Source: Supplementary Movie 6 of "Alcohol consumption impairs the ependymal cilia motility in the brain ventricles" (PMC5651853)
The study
The authors film live ependymal cilia, which line the brain ventricles, in fresh brain sections. They sort the cilia into types I, II and III by beating frequency and beating angle, and test what ethanol does to beating, both on slices and in rats given ethanol by mouth.

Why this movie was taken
It is the ethanol-treated recording for type III cilia (label in the frame) in the lateral ventricle. A sagittal brain section from a wild-type C57BL/6 mouse was incubated in 0.25% ethanol in DMEM at 37 °C for 5 minutes; the same areas were recorded before ethanol for comparison. Single panel, differential interference contrast (DIC), 60x oil objective, greyscale, no fluorescent marker. Stated capture rate 200 frames per second; 200 frames, so about 1 s in real time. The printed clock runs 00:00 to 03:19 without units; it appears to count frames, not real minutes and seconds. No scale bar is visible in the frames shown.

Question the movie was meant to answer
How do type III cilia move after ethanol exposure, in beat frequency and pattern?

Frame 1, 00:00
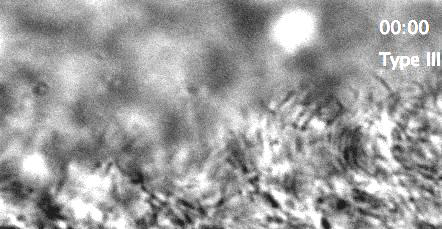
Ependymal cells form the epithelium between brain tissue and the fluid-filled lateral ventricle, and each mature cell bears a tuft of motile cilia. In motile cilia generally, ATP-driven dynein arms slide the microtubule doublets of a 9+2 axoneme against one another, and anchoring converts sliding into bending. Coordinated beats move cerebrospinal fluid along the wall, so frequency, sweep angle and coordination all affect local flow.

The experiment asks whether ethanol alters that motor or its control in type III cilia. In airway cilia, brief ethanol exposure can speed beating through nitric oxide and cyclic-nucleotide kinases, while prolonged exposure can blunt that response; ependymal cells need not behave the same way.

This tissue has already had five minutes in ethanol, so the frame is not a baseline. The cells still carry cilia: fine, roughly parallel shafts project from the sloping tissue edge into the lumen, clearest along its higher stretch. Neighbouring shafts lean together in places, consistent with shared orientation within tufts, but their overlap hides individual cells. The rounded bodies in the lumen are probably shed cells or blebs out of focus. One instant cannot show whether the cilia are beating, slowed or stalled; that needs the following frames.

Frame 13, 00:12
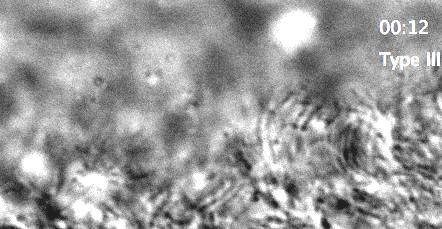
After five minutes in ethanol, ependymal cells are still driving some of their cilia. In the tufts along the lower part of the wall, the shafts change lean and curvature every few frames: one dark shaft or bundle bows into an arc early on, and by now a row of parallel shafts slants toward the lumen. Changes this fast, about 60 ms in all at the stated rate, fit dynein-driven bending better than passive drift. At the far end of the higher stretch, shafts also splay and regroup.

Between these regions, the group with the clearest shafts keeps nearly the same orientation, so those cilia may be idle, beating only slightly, or sweeping out of the focal plane.

A small luminal particle travels steadily along the wall toward the higher stretch, while others move little. This suggests local, uneven flow, probably generated by the cilia, though they may lie at different depths. Overlapping shafts hide full cycles, so frequency, and any effect of ethanol on it, remains unresolved.

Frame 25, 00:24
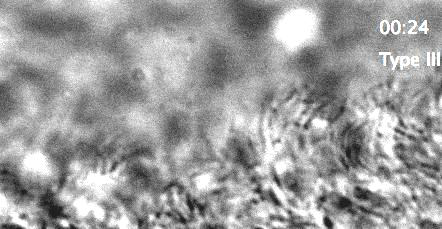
Ependymal cells along the lower wall reverse their cilia repeatedly in these 60 ms. The shafts that slanted toward the higher stretch lean the opposite way by 00:14, slant toward it again at 00:16, lean away at 00:18, cross and bunch, lean away once more at 00:21 and regain the slant by 00:23. Like phases thus return after three to four frames, or 15-20 ms at the stated rate, roughly 50-65 Hz. Such fast reversals with changing curvature fit dyneins on opposite sides of the axoneme taking turns, so ethanol has not stalled this motor. I cannot assign power and recovery strokes here, because overlapping shafts may be different cilia.

The neighbouring tuft only rocks a little, briefly standing straighter near 00:16, while the upright shafts beside it barely turn. Beat amplitude, or the plane of beating, thus differs over a few cell widths.

Several small particles now travel together toward the higher stretch and slightly into the lumen, some fading as they probably leave focus. That makes the flow look broader than I suggested earlier. Ciliary pumping is the likely source, though bath drift could contribute.

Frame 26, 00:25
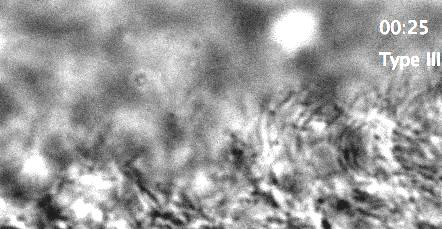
Ependymal cells on the lower wall are still cycling their cilia rapidly in ethanol. One frame ago the shafts here were bowed and bunched, with a short hooked arc at their tips. Now a long, nearly straight shaft or bundle, with thinner ones beside it, reaches into the lumen leaning away from the higher stretch. If these are the same cilia, they unbent and swung within about 5 ms, which is too fast for drift and probably reflects dynein-driven sliding passing from one side of the axoneme to the other. The whole tissue jolts slightly at 00:24 and settles back here, but by far too little to turn a shaft this way. Shafts from a neighbouring cell rotating into focus could look similar.

The lean matches those at 00:14, 00:18 and 00:21, so these cilia have probably completed three cycles in 55 ms, near 55 Hz at the stated rate, if the same cilia are in view each time.

The upright tuft on the higher stretch changes much less, so the uneven movement along the wall persists.

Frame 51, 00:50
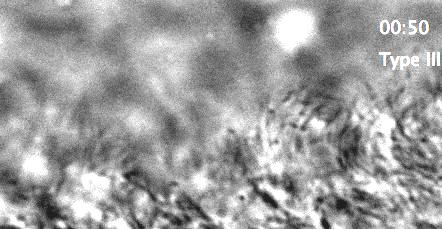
Ependymal cells on the lower wall keep their cilia sweeping back and forth in ethanol, about seven times in these 125 ms. Shafts lean away from the higher stretch at 00:25, 00:28, 00:32, 00:36, 00:40, 00:43, 00:47 and 00:50, and slant or arch toward it between, most clearly at 00:27, 00:33, 00:38, 00:41 and 00:45. Dynein activity switching sides of the axoneme would explain this repeated reversal.

Seven cycles in 25 frames is about 56 Hz at the stated rate, and the spacing of three or four frames varies little, so the axonemal oscillator is steady. That is brisk for ependymal cilia: rat ones averaged about 36 Hz at 37 °C in other work (PMC3555703). Whether ethanol slowed these from something faster cannot be told without their baseline.

The tuft bordering the higher stretch rocks through a narrower angle and never reverses. Upright shafts beyond barely turn, while particles still drift past them and outward, consistent with continued pumping.

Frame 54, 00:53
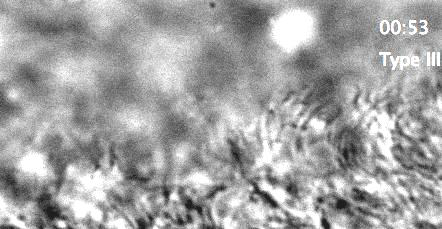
Ependymal cells on the lower wall reverse their cilia again, in about 10 ms at the stated rate. Shafts leaning away from the higher stretch at 00:50 become a crossed tangle at 00:51. By 00:52 fine shafts slant toward the higher stretch, and at 00:53 a short bundle arcs that way. Loss of order between two aligned states fits dynein activity switching sides in cilia slightly out of phase, though shafts from overlapping cells could add to the tangle.

A swing this quick is what a cycle of about 18 ms, the pace of the preceding seven beats, would give. The two half-strokes may still differ in duration, and sampling every 5 ms is too coarse to separate them.

The bordering tuft shifts less and ends as a sharper shaft leaning away, opposite to its neighbours, so tufts need not move in phase. At the far end of the higher stretch, tips regroup into slanted shafts, suggesting active cilia there too. An ethanol effect still needs the pre-ethanol recording.

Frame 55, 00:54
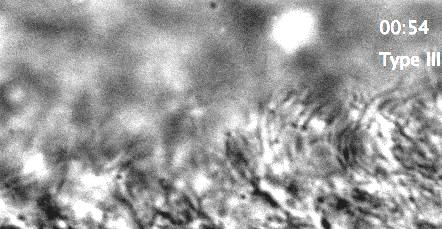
Ependymal cells on the lower wall swing their cilia back again within one frame, about 5 ms. The short bundle that arced toward the higher stretch is gone, and several dark shafts near the wall now lean away from it. A fine shaft farther along still slants toward it, so the cilia are probably not all in phase; alternatively, a new bend has started near the bases and not yet reached the tips, as in a travelling axonemal bend.

From lean-away at 00:50, through lean-toward at 00:52-00:53, to lean-away here is one full cycle in about 20 ms. Sampling allows only whole frames, so a cycle of about 18 ms would return after three or four of them, as it has done since 00:25.

The bordering tuft's sharp shaft opens into a splayed pair, so its cilia separate slightly without reversing. At the far end of the higher stretch, long shafts extend obliquely into the lumen, supporting active cilia there.

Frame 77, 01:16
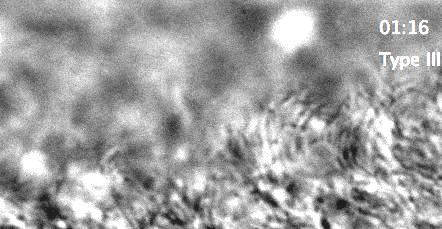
Ependymal cells on the lower wall keep beating their cilia in ethanol over the next 110 ms. Shafts lean away from the higher stretch at 00:57, 01:01, 01:05 and, lying low almost along the wall, at 01:12; they slant or arch toward it at 00:56, 01:03, 01:07 and 01:14, and end at 01:16 short and bunched. Near 56 Hz, as before, this stretch would hold about six cycles, with no pause in either posture. A low, curved posture would suit a recovery stroke, but tilting out of focus could also foreshorten the shafts.

The bordering tuft fans and loses definition without a clear reversal, while the upright shafts beyond stay nearly fixed.

At the far end of the higher stretch, the long oblique shafts of 00:54 return at 01:03, nine frames or about 45 ms later, and arches follow. If these are the same cilia, they beat well under half as fast as the lower wall, so cells a short way apart run their axonemes at different rates.

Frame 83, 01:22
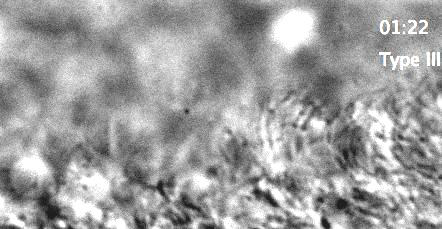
Ependymal cells on the lower wall repeat their ciliary stroke at a steady pace in ethanol. Shafts slant toward the higher stretch at 01:17, give way to shorter, flatter shapes by 01:19, and slant that way again at 01:21. Four frames, about 20 ms, is as close as this sampling can come to the 18 ms cycle counted earlier. A pale oblique streak just above, probably a tilted cilium or bundle at another depth, also elongates at 01:17 and again near 01:21, but its rhythm is too weak to say that it follows the same beat.

So regular a return suggests a self-sustaining axonemal oscillator, with dyneins alternating sides and ATP still adequate. It reports no ethanol effect without the baseline. The hooked pale shaft is replaced by an upright one by 01:22, consistent with unbending if it is the same cilium.

The upright shafts on the higher stretch barely turn, while a small particle comes into focus and hardly moves for two frames, so fluid just off the wall is not carried at an even pace.

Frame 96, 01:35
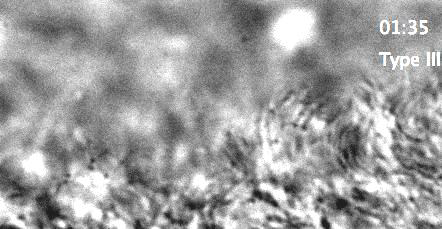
Ependymal cells at the far end of the higher stretch complete one wide, slow ciliary cycle in ethanol. Their shafts lean back toward the lower wall at 01:25, stand nearly upright at 01:26, and by 01:28 reach straight and long to the other side, a sweep of about 90° in 15 ms. They then lie lower and arch, curl back, and lean toward the lower wall again at 01:34-01:35. That is ten frames, about 50 ms or 20 Hz. A fast, straight sweep followed by a slower, bent return looks like a power stroke and a recovery stroke, and the fast sweep points the way the particles travel.

The lower wall meanwhile keeps its quicker beat: shafts lean away at 01:22, 01:26, 01:29 and 01:33 and slant or arch toward the higher stretch at 01:24, 01:28 and 01:31, about 3.5 frames per cycle, near 57 Hz.

The bordering tuft sharpens and blurs without reversing, perhaps because its cilia beat partly through the focal plane. The upright shafts beyond barely turn. A small particle darts outward by 01:24, then slows and fades by 01:28, consistent with uneven cilia-driven flow.

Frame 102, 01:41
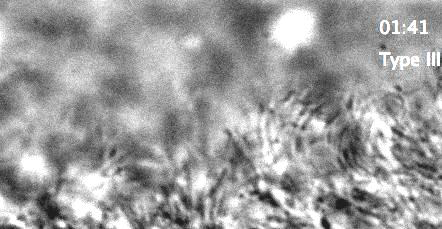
Ependymal cells on the lower wall drive their cilia through more than one cycle in ethanol. Dark shafts lean away from the higher stretch at 01:36, fine shafts slant toward it by 01:38, then shafts stand straighter at 01:39 and lean away, low to the wall, at 01:40: four frames, as a cycle of about 18 ms allows. By 01:41 the shafts splay in both directions, probably because overlapping cilia are out of phase as dynein activity switches sides.

The bordering tuft changes at a similar pace: broad at 01:36, a single sharp shaft at 01:39, broad again at 01:40. This supports beating partly through the focal plane, so its narrow rocking may understate its true amplitude; six frames are too few to show whether the two rates are equal.

Far-end cilia again reach straight to the far side at 01:37-01:38, ten frames after 01:28, then curl over. Their slow cycle near 20 Hz has therefore repeated. The upright shafts between barely turn. A pale luminal particle moves that way, so fast reciprocal beating probably sustains net flow, though bath drift remains possible.

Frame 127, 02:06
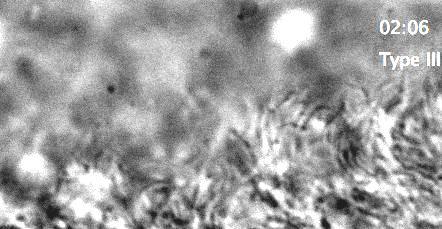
Ependymal cells on the lower wall keep cycling their cilia in ethanol over these 125 ms. The splayed shafts of 01:41 are low and bunched at 01:45 and arch toward the higher stretch at 01:46; they lean away at 01:54, slant toward it at 01:56, lean away again, longest, at 01:58, arch toward it at 02:00, and are curved and bunched at 02:06. Where neighbouring frames are compared, each reversal takes two or three of them, so the beat near 56 Hz continues and the interval holds about seven cycles. Frames 20-25 ms apart would show only a slow, strobe-like progression through the phases. No ethanol effect can be read from this.

The bordering tuft blurs and broadens, sharpens by 01:58, then broadens by 02:06, still without reversing. The upright shafts barely turn, whereas far-end cilia keep up their slower, wider sweep. Several dark particles come into focus and drift toward the higher stretch, some also outward, consistent with continued pumping.

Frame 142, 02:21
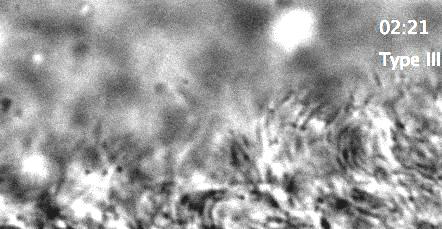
Ependymal cells on the lower wall take their cilia through the same ordered sequence about four times in these 75 ms in ethanol. Shafts lean away from the higher stretch at 02:08, slant toward it at 02:10-02:11, lie low and away at 02:12, arch toward it at 02:14, lean away at 02:16, arch toward it as a parallel set at 02:18, lean away at 02:19, and by 02:21 a dark bundle hooks toward it along the wall. Such hooked, flattened shapes show strong axonemal bending, probably as dynein-driven bends travel toward the tips.

Matching phases return after three to four frames, 15-20 ms, consistent with the beat near 56 Hz. Half that rate is excluded here, because both opposite leans are seen twice within every seven or eight frames.

The bordering tuft resolves into separate shafts by 02:18, still leaning away. A dark particle travels along the wall toward the higher stretch throughout, blurring as it goes, so the fluid keeps moving one way while the cilia reverse, though bath drift could contribute.

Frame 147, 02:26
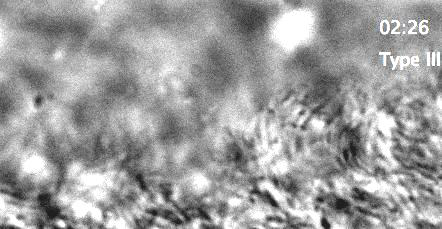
Ependymal cells on the lower wall complete a ciliary cycle in about 15-20 ms while still in ethanol. The hooked bundle of 02:21 gives way to shafts leaning away from the higher stretch at 02:22-02:23. A parallel set slants toward it at 02:24, curves and bunches at 02:25, and lies low, leaning away, by 02:26. The bordering tuft resolves into separate shafts at 02:21 and 02:25, and blurs at 02:22 and 02:26. These three-to-four-frame returns fit the beat near 56 Hz, though they say nothing about an ethanol effect.

Far-end cilia lean back toward the lower wall at 02:22 and reach obliquely the other way by 02:24-02:25, then look rounder, consistent with their own slower cycle.

Luminal particles all move toward the higher stretch, and a dark one nearer the wall travels faster than two pale ones farther out. The dark one and the nearer pale one surge at 02:23 and almost stop at 02:25, while the outermost pale one moves more evenly. Flow that is fastest and most pulsed near the cilia points to ciliary pumping rather than uniform bath drift, although differing depths could mimic part of the gradient.

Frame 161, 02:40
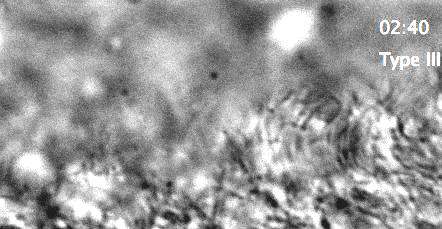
Ependymal cells on the lower wall hold a very regular ciliary rhythm in ethanol. Shafts bend low toward the higher stretch as a dark arched band at 02:28 and again at 02:35, and slant that way as parallel sets at 02:31 and 02:38; between these they lean away or lie low, as at 02:26 and 02:33, and by 02:40 they are short and bunched. Swings toward the higher stretch thus come three or four frames apart. With the hooked bundle of 02:21, the arched phase has recurred twice at seven-frame intervals, each holding two cycles, which gives about 57 Hz. Such constancy suggests stable dynein switching and adequate ATP, but not whether ethanol changed the rate.

The bordering tuft broadens and resolves into shafts without reversing. Two luminal particles near the wall advance in surges, largest at 02:27 and 02:31-02:32, with near-stops between, while one farther out moves more evenly. Pulses four to five frames apart are close to the beat period of cilia along this wall, so individual strokes probably push the fluid; uniform bath drift would not pulse.

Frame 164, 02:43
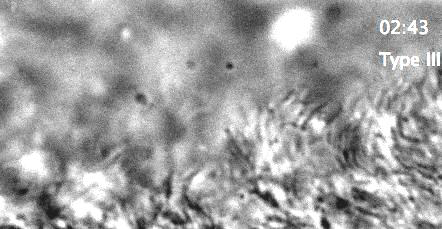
Ependymal cells on the lower wall swing their cilia out and start back within 15 ms, still in ethanol. Short, bunched shafts at 02:40-02:41 extend as fine shafts slanting toward the higher stretch at 02:42. By 02:43 one dark shaft stands nearly upright and another leans away, while a fine one still slants toward it, so the cilia are probably not all in phase. The 02:42 slant comes four frames after the one at 02:38 and seven after the arch at 02:35, as expected if two cycles fit into seven frames. The rate near 57 Hz therefore holds, though an ethanol effect still needs the baseline.

The bordering tuft blurs and resolves without reversing, while far-end cilia extend as oblique shafts by 02:43.

Luminal particles all advance toward the higher stretch, but some veer outward and others slightly toward the wall. Uniform bath drift would not produce such divergence; ciliary pumping past an uneven wall could.

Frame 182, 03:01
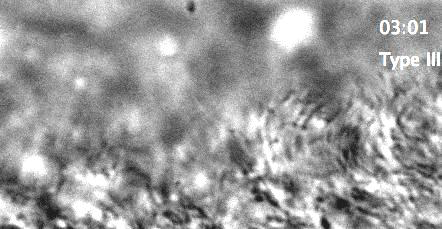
Ependymal cells on the lower wall keep their cilia oscillating in ethanol for another 90 ms. Shafts lean away from the higher stretch at 02:44, 02:47, 02:51, 02:54-02:55, 02:58 and 03:01, and slant or arch toward it between, at 02:46, 02:49-02:50, 02:53, 02:56 and 03:00; at 02:50 several bow together into parallel arcs. That is five cycles in about 17 frames, so the beat stays at or slightly above 56 Hz. The regular bowing fits bends travelling along axonemes that are roughly in step within this group. An ethanol effect still needs the baseline.

The bordering tuft is sharp at 02:46 and 02:58 but blurred at 02:49 and 03:01, so it also keeps beating, partly through the focal plane.

Meanwhile a pale particle advances toward the higher stretch and slightly outward from 02:52 to 03:01, in uneven steps but without clearly turning back. The fluid therefore moves on through two to three ciliary cycles without net reversal, as expected if an asymmetric stroke rectifies the beat into flow, though bath drift could contribute.

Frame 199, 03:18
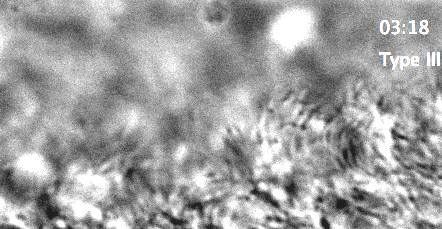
Ependymal cells on the lower wall hold a regular ciliary beat in ethanol almost to the end of the recording. Short dark shafts diverge from the wall at 03:04 and again at 03:15. A dark band of shafts lies low toward the higher stretch at 03:07, 03:11, 03:14 and 03:18, with upright and lean-away shapes between. Three cycles in eleven frames is about 55 Hz, in line with the 56-57 Hz held through most of the record, given the stated capture rate.

The bordering tuft also sharpens at 03:04 and 03:15, but over the record its rhythm is nearer 59 Hz. A lead of about 3 Hz would slip roughly three cycles in a second, so neighbouring cells run at similar rates without staying locked in phase. The upright shafts still barely turn, and far-end cilia continue their slower sweep, leaning back toward the lower wall at 03:10 and reaching the other way by 03:13.

A small dark particle moves toward the higher stretch, consistent with sustained pumping. The dynein motor clearly survives five minutes in ethanol, but whether it slowed needs the baseline.

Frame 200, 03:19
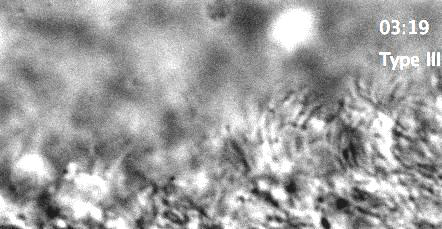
Ependymal cells on the lower wall end the recording still beating in ethanol, reversing their cilia within one frame, about 5 ms. The dark band lying low toward the higher stretch at 03:18 is replaced by short shafts leaning away, beside one small, more upright shaft. A pale spot above them, perhaps a tilted cilium, spreads and dims at the same moment. Dynein activity switching sides would explain so quick a change, though different overlapping cilia may be coming into view.

The bordering tuft sharpens from a broad blur into a shaft leaning away, four frames after it was last sharp at 03:15, roughly its own cycle of about 17 ms. The upright shafts beyond barely turn, while far-end cilia lean back toward the lower wall again, nine to ten frames after 03:10, keeping their rate near 20 Hz.

Over about 1 s, neither the rate nor the vigour of the lower-wall beat runs down, so ATP supply and axonemal bending probably remain adequate. Ethanol could still have changed frequency or sweep angle, which only the same area's pre-ethanol recording can show.

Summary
Ependymal cells turn ATP-driven dynein sliding into axonemal bending, and their cilia push cerebrospinal fluid along the ventricle wall. After five minutes in ethanol, cilia on the lower wall reversed every few frames from start to end: seven cycles from 00:25 to 00:50, four from 02:08 to 02:21 and three from 03:07 to 03:18. The beat held at 55-57 Hz at the stated capture rate, without run-down.

The wall was not uniform. Cilia at the far end made a wider, slower cycle near 20 Hz, clearest at 01:25-01:35: a fast, straight sweep along the flow, then a slower, arched return. The bordering tuft rocked narrowly near 59 Hz without reversing, and the upright shafts beyond barely turned. Luminal particles mostly travelled toward the higher stretch, and near the wall they advanced in surges (02:21-02:32). The record spans about 1 s, so it shows sustained beating but not a developing response to ethanol.

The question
Partly answered. All the active groups still beat rhythmically after ethanol, but at different rates. The study defines type III as at most 30 Hz with a sweep of at least 135°. Of the cilia in focus, only the far-end group, at about 21 Hz, meets the frequency limit. Its straight sweep covers about 90° (01:25-01:28); the low arched shafts that follow reach farther, but I could not confirm 135°. Blurred cilia above the lower wall, at about 23.5 Hz, also meet the limit. The 56 Hz lower wall does not. That rate is firm as long as the true beat is below 100 Hz: its overtones fold to the places 56.5 Hz predicts, not those for half that rate. All values depend on the stated capture rate.

The authors' legend says type III beating decreased; this movie alone cannot show it. The untreated type III recording shows a visibly different field, also with mixed rates (about 26-62 Hz), so it is not a paired baseline. In rat slices, short exposure to 0.1-1% ethanol had no significant effect on ependymal beat frequency (PMC3626944), so the effect needs the same area's pre-ethanol recording.

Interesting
1. Neighbouring groups run at separate rates (about 21, 56 and 59 Hz), and even the two closest would slip about three cycles in 1 s. Confidence is high for the slow far end, moderate for the 3 Hz gap. Rate may be set by each cell rather than by fluid coupling. Cell-by-cell frequency maps before and after ethanol would also show whether one group is more sensitive.

2. Upright shafts on the higher stretch barely turn from 00:12 to 03:19, and most of that patch has no beat rhythm. The difference is clear; its cause is not. These cilia may be idle, ethanol-sensitive or damaged by slicing. Filming them before ethanol and after washout would separate these.

3. Near the wall at 02:21-02:32, particles surge and nearly stop every four to five frames, while one farther out moves evenly. Pulses at nearly the ciliary period favour stroke-by-stroke pumping over bath drift. Only a few particles show it and their depth is unknown. Tracking beads in three dimensions with dynein reversibly inhibited would test it.

